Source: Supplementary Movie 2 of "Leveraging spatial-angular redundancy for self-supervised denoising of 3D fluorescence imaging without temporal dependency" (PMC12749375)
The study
The authors develop LF-denoising, a self-supervised network that removes photon noise from light field microscopy images using the spatial and angular information within each recording. They compare it with other denoising methods in several animals.

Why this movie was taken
It tests hours-long 3D imaging of a living zebrafish embryo with scanning light field microscopy. One cell was injected with PH-mCherry mRNA at the 16-32 cell stage to label membranes; embryos were mounted at 70% epiboly (8 h postfertilization). The supplement describes three parts, but our text for the third is cut off. Part I shows kymographs (position against time) and center views at 500 and 10 µW/mm². Part II compares raw data with DeepCAD-RT (which uses neighbouring time points) and LF-denoising, before and after 3D reconstruction. The closing view, probably Part III, is a replay with raw left and LF-denoising right; brighter colours mean more signal. It is played at ×1000, with a clock in hours, a 10 µm scale bar and a printed "Migrasome" label.

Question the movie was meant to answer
How do laser intensity and denoising method affect what can be seen of membranes over hours of imaging?

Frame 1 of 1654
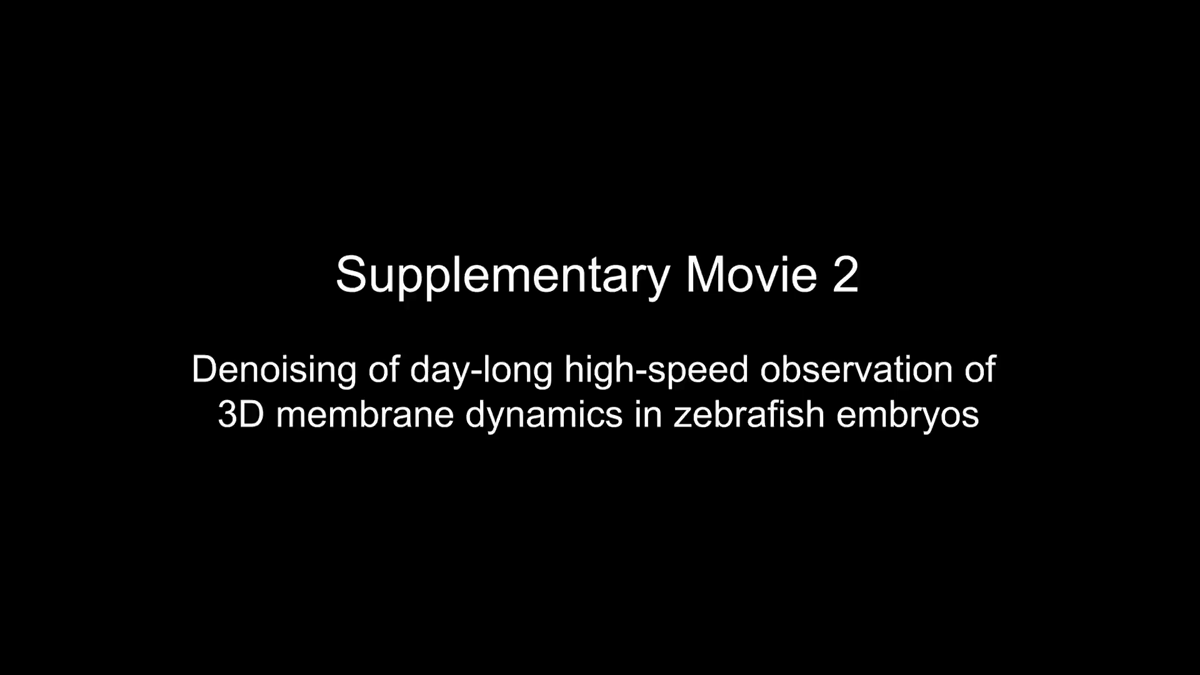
The system is a zebrafish embryo in mid-gastrulation, mounted at 70% epiboly, when the blastoderm has spread over more than two-thirds of the yolk. In embryos of this stage, cells normally thin and spread toward the vegetal pole, mesendoderm internalizes at the margin, and cells converge and extend to build the body axis. Migrating cells push out actin-driven protrusions and pull retraction fibres behind them. In zebrafish gastrulae, other work has shown that migrasomes, membrane vesicles that swell on these fibres, release signals such as Cxcl12 that help organize later organ formation.

PH-mCherry reports the plasma membrane because PH domains of this kind bind phosphoinositide lipids, probably PI(4,5)P2 here. Injecting one cell at the 16-32 cell stage should label only its descendants, leaving thin processes visible against unlabelled neighbours.

The experiment asks how much membrane behaviour survives at 10 rather than 500 µW/mm². Strong light can bleach mCherry and generate reactive oxygen that harms cells, while weak light spares them but buries fine fibres in photon noise.

Only the title is shown so far, promising day-long observation of 3D membrane dynamics; no cell is visible, so the embryo's state cannot yet be judged.

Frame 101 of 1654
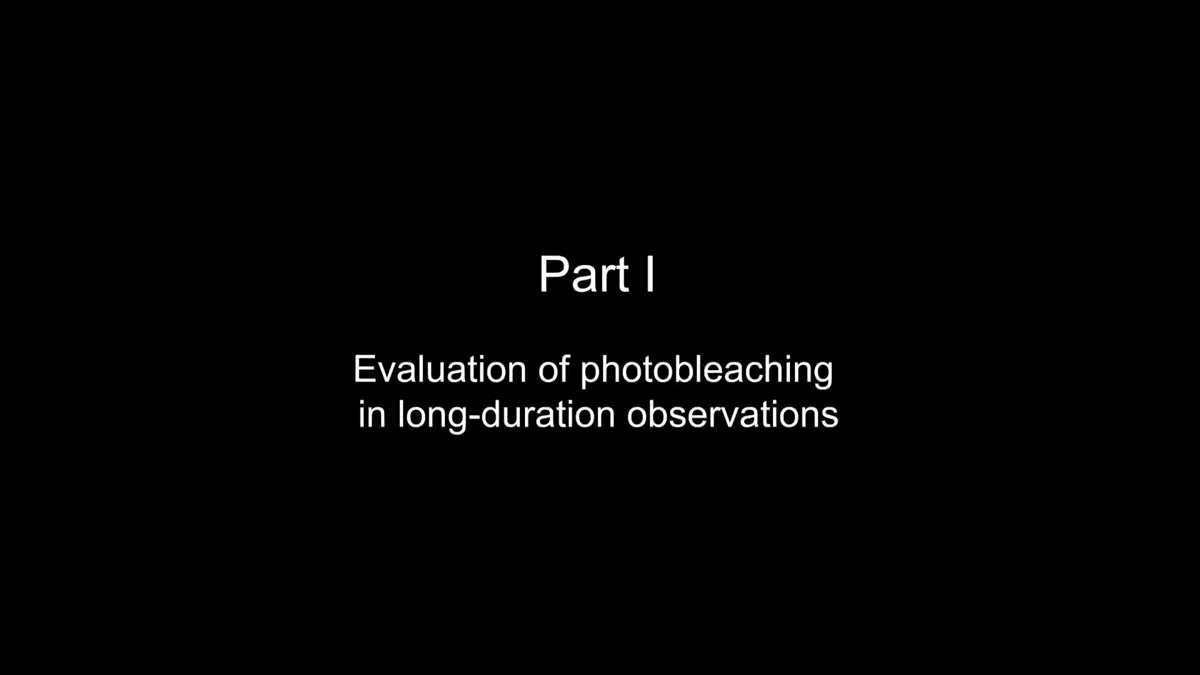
The embryo is still out of view, so nothing can be said yet about its cells; only the heading for Part I appears, announcing a test of photobleaching over long observation.

What that test will read is the balance of PH-mCherry in the labelled descendants. Injected mRNA is a finite supply: translation and mCherry maturation add fluorescent protein, while mRNA decay, protein turnover and spreading of the protein over more membrane as cells divide lower the signal per membrane. Bleaching adds a light-dependent loss. A membrane that dims over hours is therefore not proof of bleaching by itself, and cells migrating out of the imaged volume would also darken a kymograph. Faster fading at 500 than at 10 µW/mm² would point to light as the cause, provided the compared regions hold similar cells at similar stages.

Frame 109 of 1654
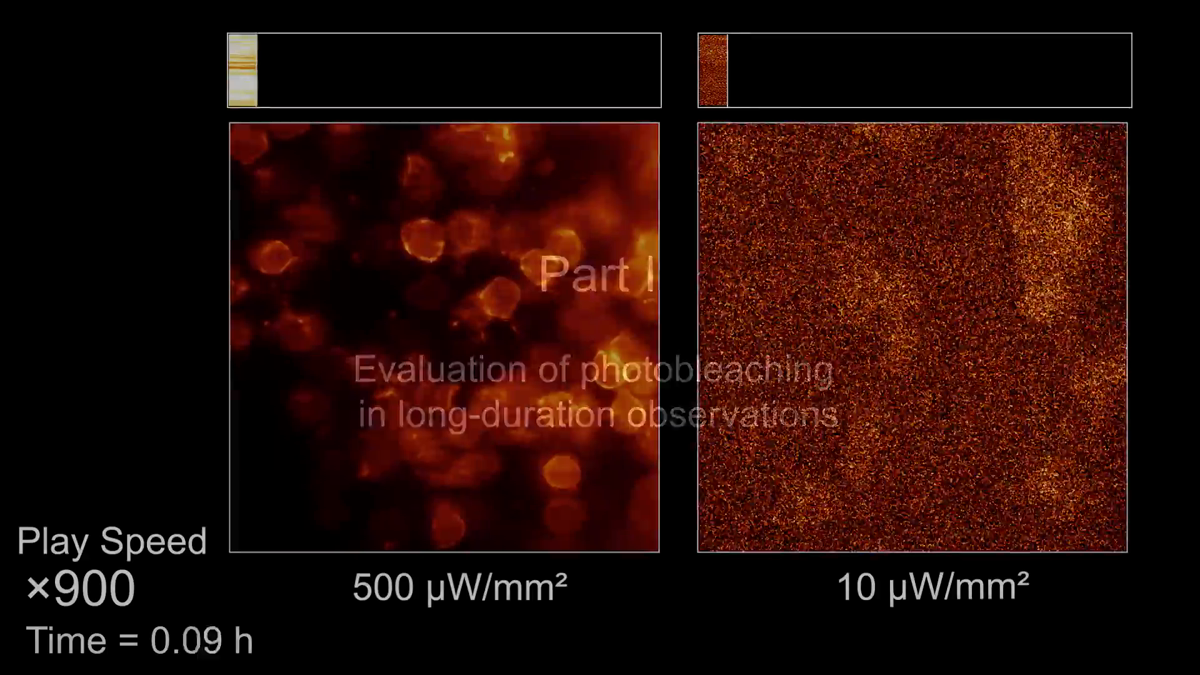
The gastrula's labelled descendants now come into view as a loose, mosaic population. At 500 µW/mm², PH-mCherry outlines rounded to slightly polygonal cells, some isolated and others crowded together. Their shape suits deep cells, which pack loosely and crawl past one another, better than the broad, flat cells of the enveloping layer. The dark spaces between them probably hold unlabelled neighbours and interstitial fluid, so they are not necessarily empty. A few bright dots lie beside cells, but they could be protrusion tips, vesicles or debris, and nothing yet identifies them as migrasomes.

At 10 µW/mm², only broad patches of labelled tissue rise above photon noise, so cell edges cannot be followed. The cells appear to differ between the two views.

The cells barely move in these first 0.09 h, and the overall brightening is the title dissolving. The high-power kymograph holds steady bands but looks near saturation, which could hide early bleaching.

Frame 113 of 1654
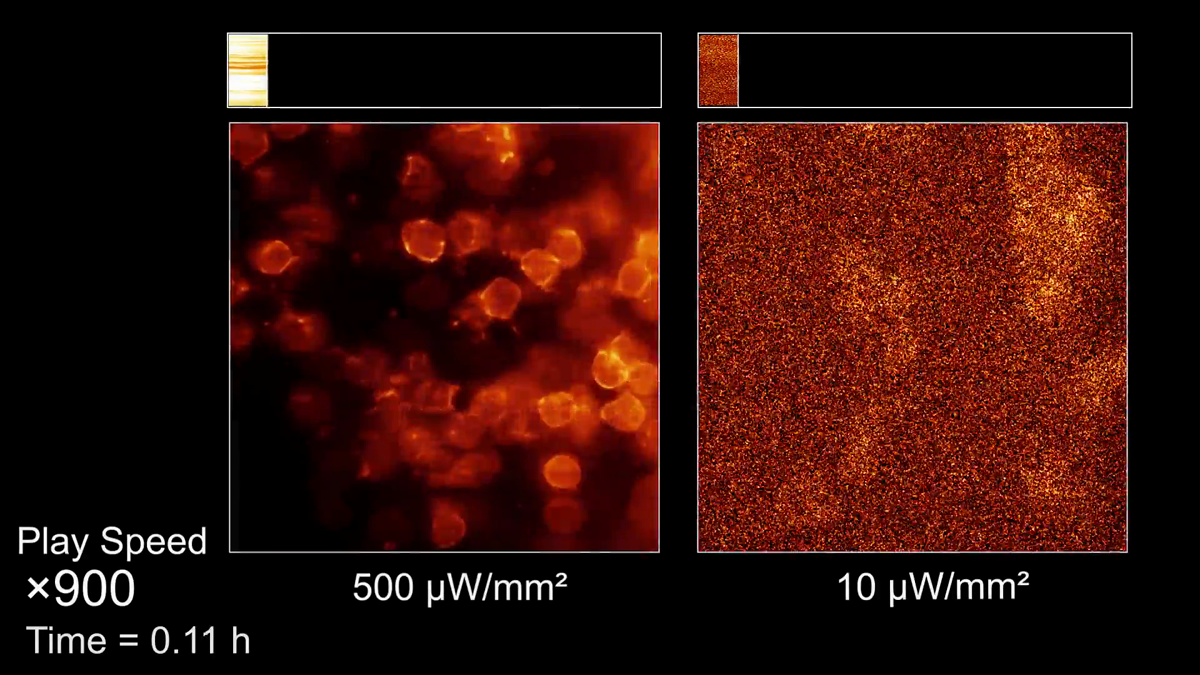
The labelled deep cells hold their places over these 0.02 h (about a minute), with no clear rearrangement, division or rounding. That fits their known pace: gastrula deep cells typically crawl a micrometre or two per minute, a small fraction of a cell diameter in this time.

With the title gone, the 500 µW/mm² view shows PH-mCherry concentrated unevenly around cell outlines, with bright spots on the rims and where neighbours touch. At contacts, two labelled membranes probably add their signal. On free edges, folded membrane or small protrusions could do the same, so local phosphoinositide enrichment cannot be assumed.

At 10 µW/mm², the grain changes while the broad patches stay put, which supports their being labelled tissue rather than noise, though no single cell can be resolved. The brightening in both views is the title finishing its fade, not new PH-mCherry, and neither kymograph yet shows convincing bleaching.

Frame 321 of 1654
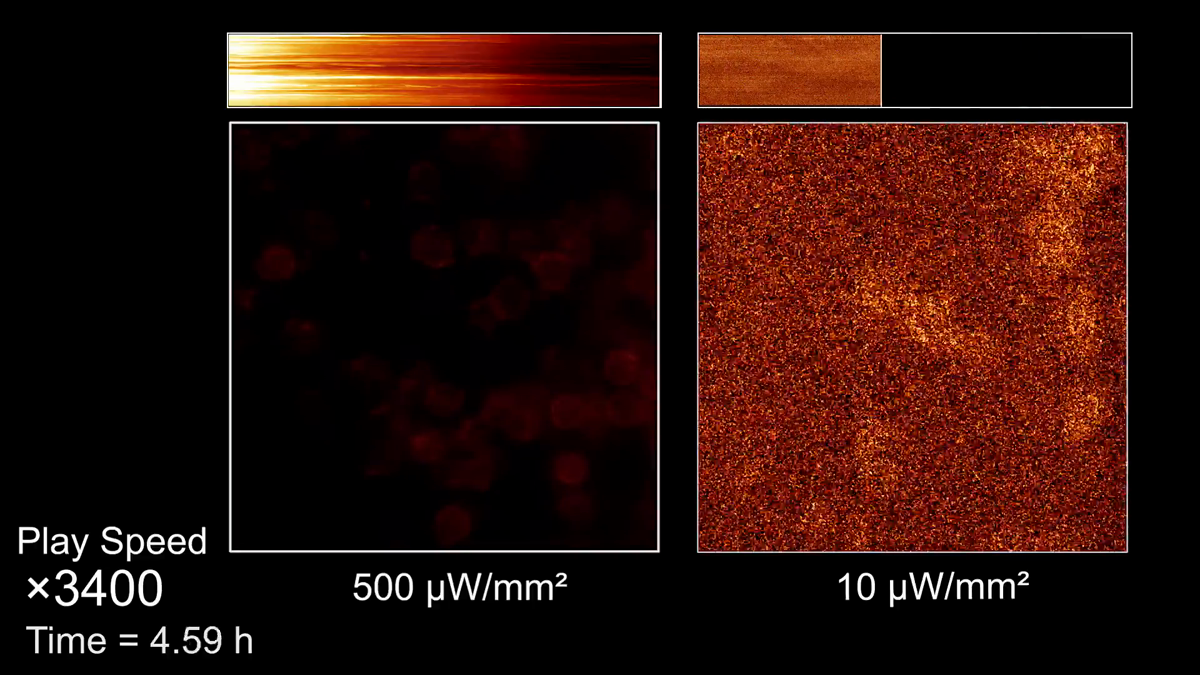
At 500 µW/mm², light is destroying PH-mCherry faster than the labelled cells can replace it: their outlines fade steadily and are nearly lost by 1.17 h. The same cells remain recognisable, without clear division or departure, and their kymograph bands dim together, so photobleaching fits better than migration or dilution. The filled kymograph and unchanging view after about 1.3 h suggest a held last image, so its later stillness says nothing about cell health.

At 10 µW/mm², labelled tissue keeps its signal through 4.59 h, probably because bleaching is slow and new protein may offset losses. Its patches change little in the first hour, then elongate and partly separate, consistent with slow tissue rearrangement, though single cells stay unresolved.

My earlier crawling pace looks too fast here: cells at 500 µW/mm² shifted less than a diameter in an hour. Phototoxic arrest is possible, but the dim view was also slow early on.

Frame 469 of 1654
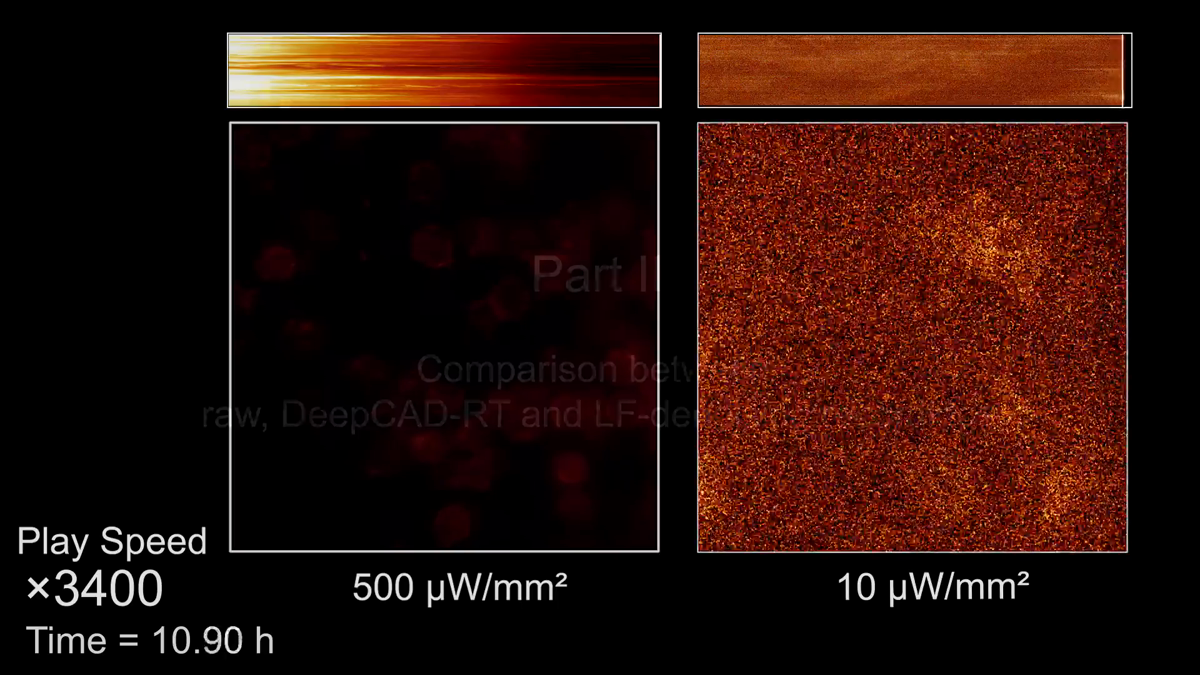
The labelled tissue at 10 µW/mm² keeps both its PH-mCherry and its ability to rearrange through 10.90 h. A central patch lasts throughout: it draws out into a tail, becomes compact by 7.69 h, then broadens. It and a neighbouring patch shift slowly in the same direction, while patches along one side break up and leave by about 9.86 h and others enter opposite. This shared motion fits tissue flow or axis growth carrying cells along, though embryo drift is possible, and cell crawling cannot be separated from it.

If imaging began near mounting, the embryo would now be about 19 h old, normally forming somites and extending its tail.

The kymograph stays even, but noise and background could mask modest loss; the final dimming is the Part II title fading in. With equal exposure schedules, this session's dose equals only about 13 minutes at 500 µW/mm², which helps explain the slow bleaching. Continued movement argues against gross light damage, but healthy development remains unproven.

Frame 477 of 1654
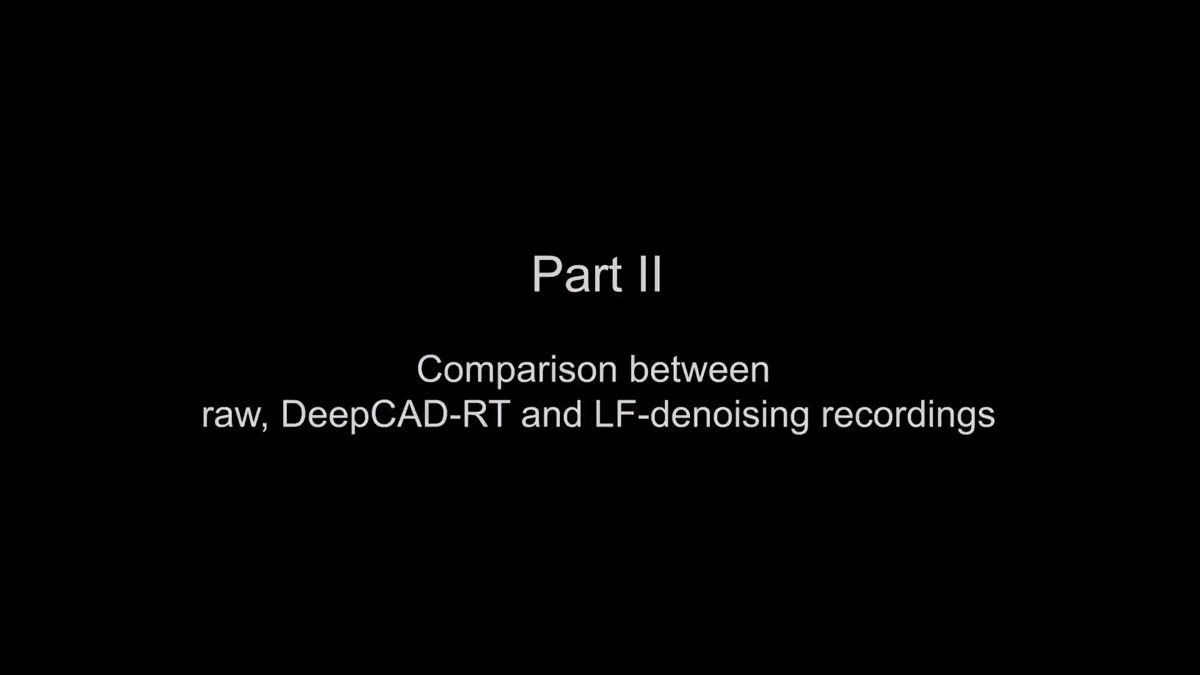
The labelled tissue at 10 µW/mm² still holds PH-mCherry in the same patches at 11.02 h, with no new rearrangement in this last 0.12 h. Its disappearance after that is the cut to the Part II title, so it says nothing about the cells.

Part II will ask which membrane structures can be recovered from such weak signal, and the cells' own speeds matter here. In other zebrafish gastrulae, blebs form and retract within about a minute and filopodia turn over within minutes, whereas cell bodies and migrasomes change more slowly. DeepCAD-RT borrows from neighbouring time points, so it should serve slow structures well but may blur or erase protrusions that change between samples. LF-denoising uses different views of the same moment, which should probably preserve brief events better. Neither method can restore membrane signal that was never detected, so a faint fibre will be most convincing if it stays attached to a cell and moves coherently over time.

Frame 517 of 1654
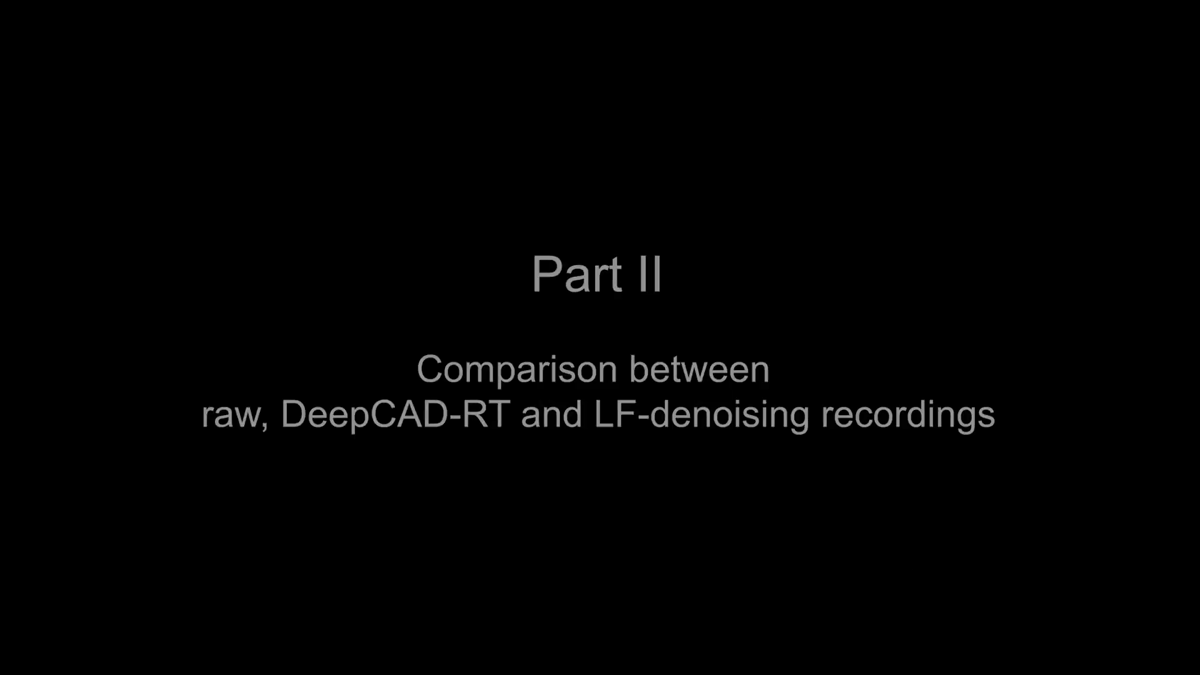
The embryo stays out of view behind the Part II heading, so this interval shows no cell behaviour and leaves the earlier reading of slow bleaching and continued rearrangement at 10 µW/mm² unchanged.

The coming comparison should be hardest on the thinnest membranes. In other migrating cells, retraction fibres are typically around 100 nm wide, below the resolution of light microscopy, so each stretch carries little membrane and few PH-mCherry molecules. A cell contact seen edge-on stacks two membranes through some depth and is far brighter, while a migrasome, usually about 0.5 to 3 µm across, gathers more membrane than the fibre bearing it. As photons become scarce, fibres should therefore probably vanish first, leaving migrasomes as apparently detached dots. A lone dot in the raw data would not show that the vesicle has separated from its cell.

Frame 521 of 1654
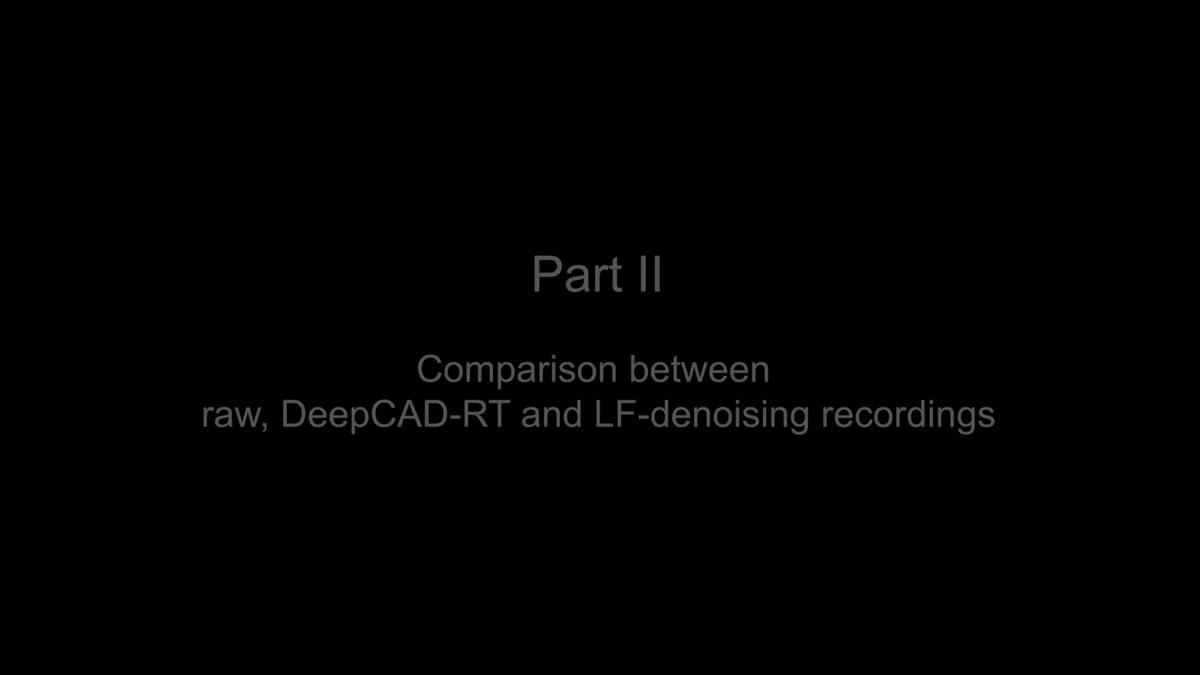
The embryo's cells remain out of view while the Part II heading fades away, so this interval adds no evidence about their membranes, movement or health, and the fading is not a loss of PH-mCherry.

When the cells return, the useful check will be whether their membranes behave as cell surfaces should. A deep cell's plasma membrane is a closed sheet, so in the 3D reconstruction its outline should continue through neighbouring depths, and a true protrusion should join that sheet at its base. An outline that breaks in one version and is whole in another more probably reflects missing photons or denoising than a ruptured cell.

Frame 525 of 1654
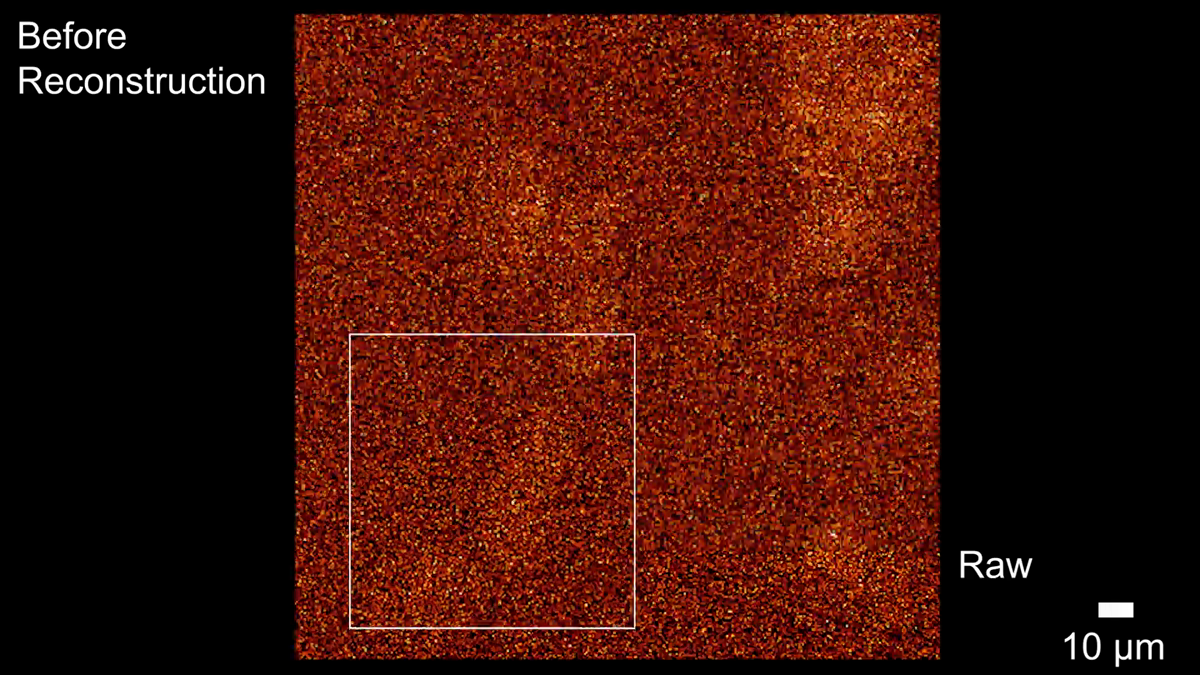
The labelled descendants return as scattered patches of PH-mCherry signal, but the raw recording detects too few photons to show where one cell's membrane ends and the next begins. The field is roughly 190-230 µm across. The central and upper patches span tens of micrometres, enough for several deep cells, which are typically 10-20 µm wide. A compact patch near the lower edge is closer to one cell's size, and a faint elongated band in the boxed area, away from the central patch, could be a short row or cluster of cells. Before reconstruction, signal from different depths also overlaps, so a patch may combine cells that do not touch.

No fibre or migrasome can be recognised. The isolated bright specks resemble the surrounding photon noise, and a real vesicle should persist between time points. This first view has no clock or light-dose label, but its patches are arranged as in the early 10 µW/mm² view of Part I, so these are very probably the same cells; it shows no movement yet.

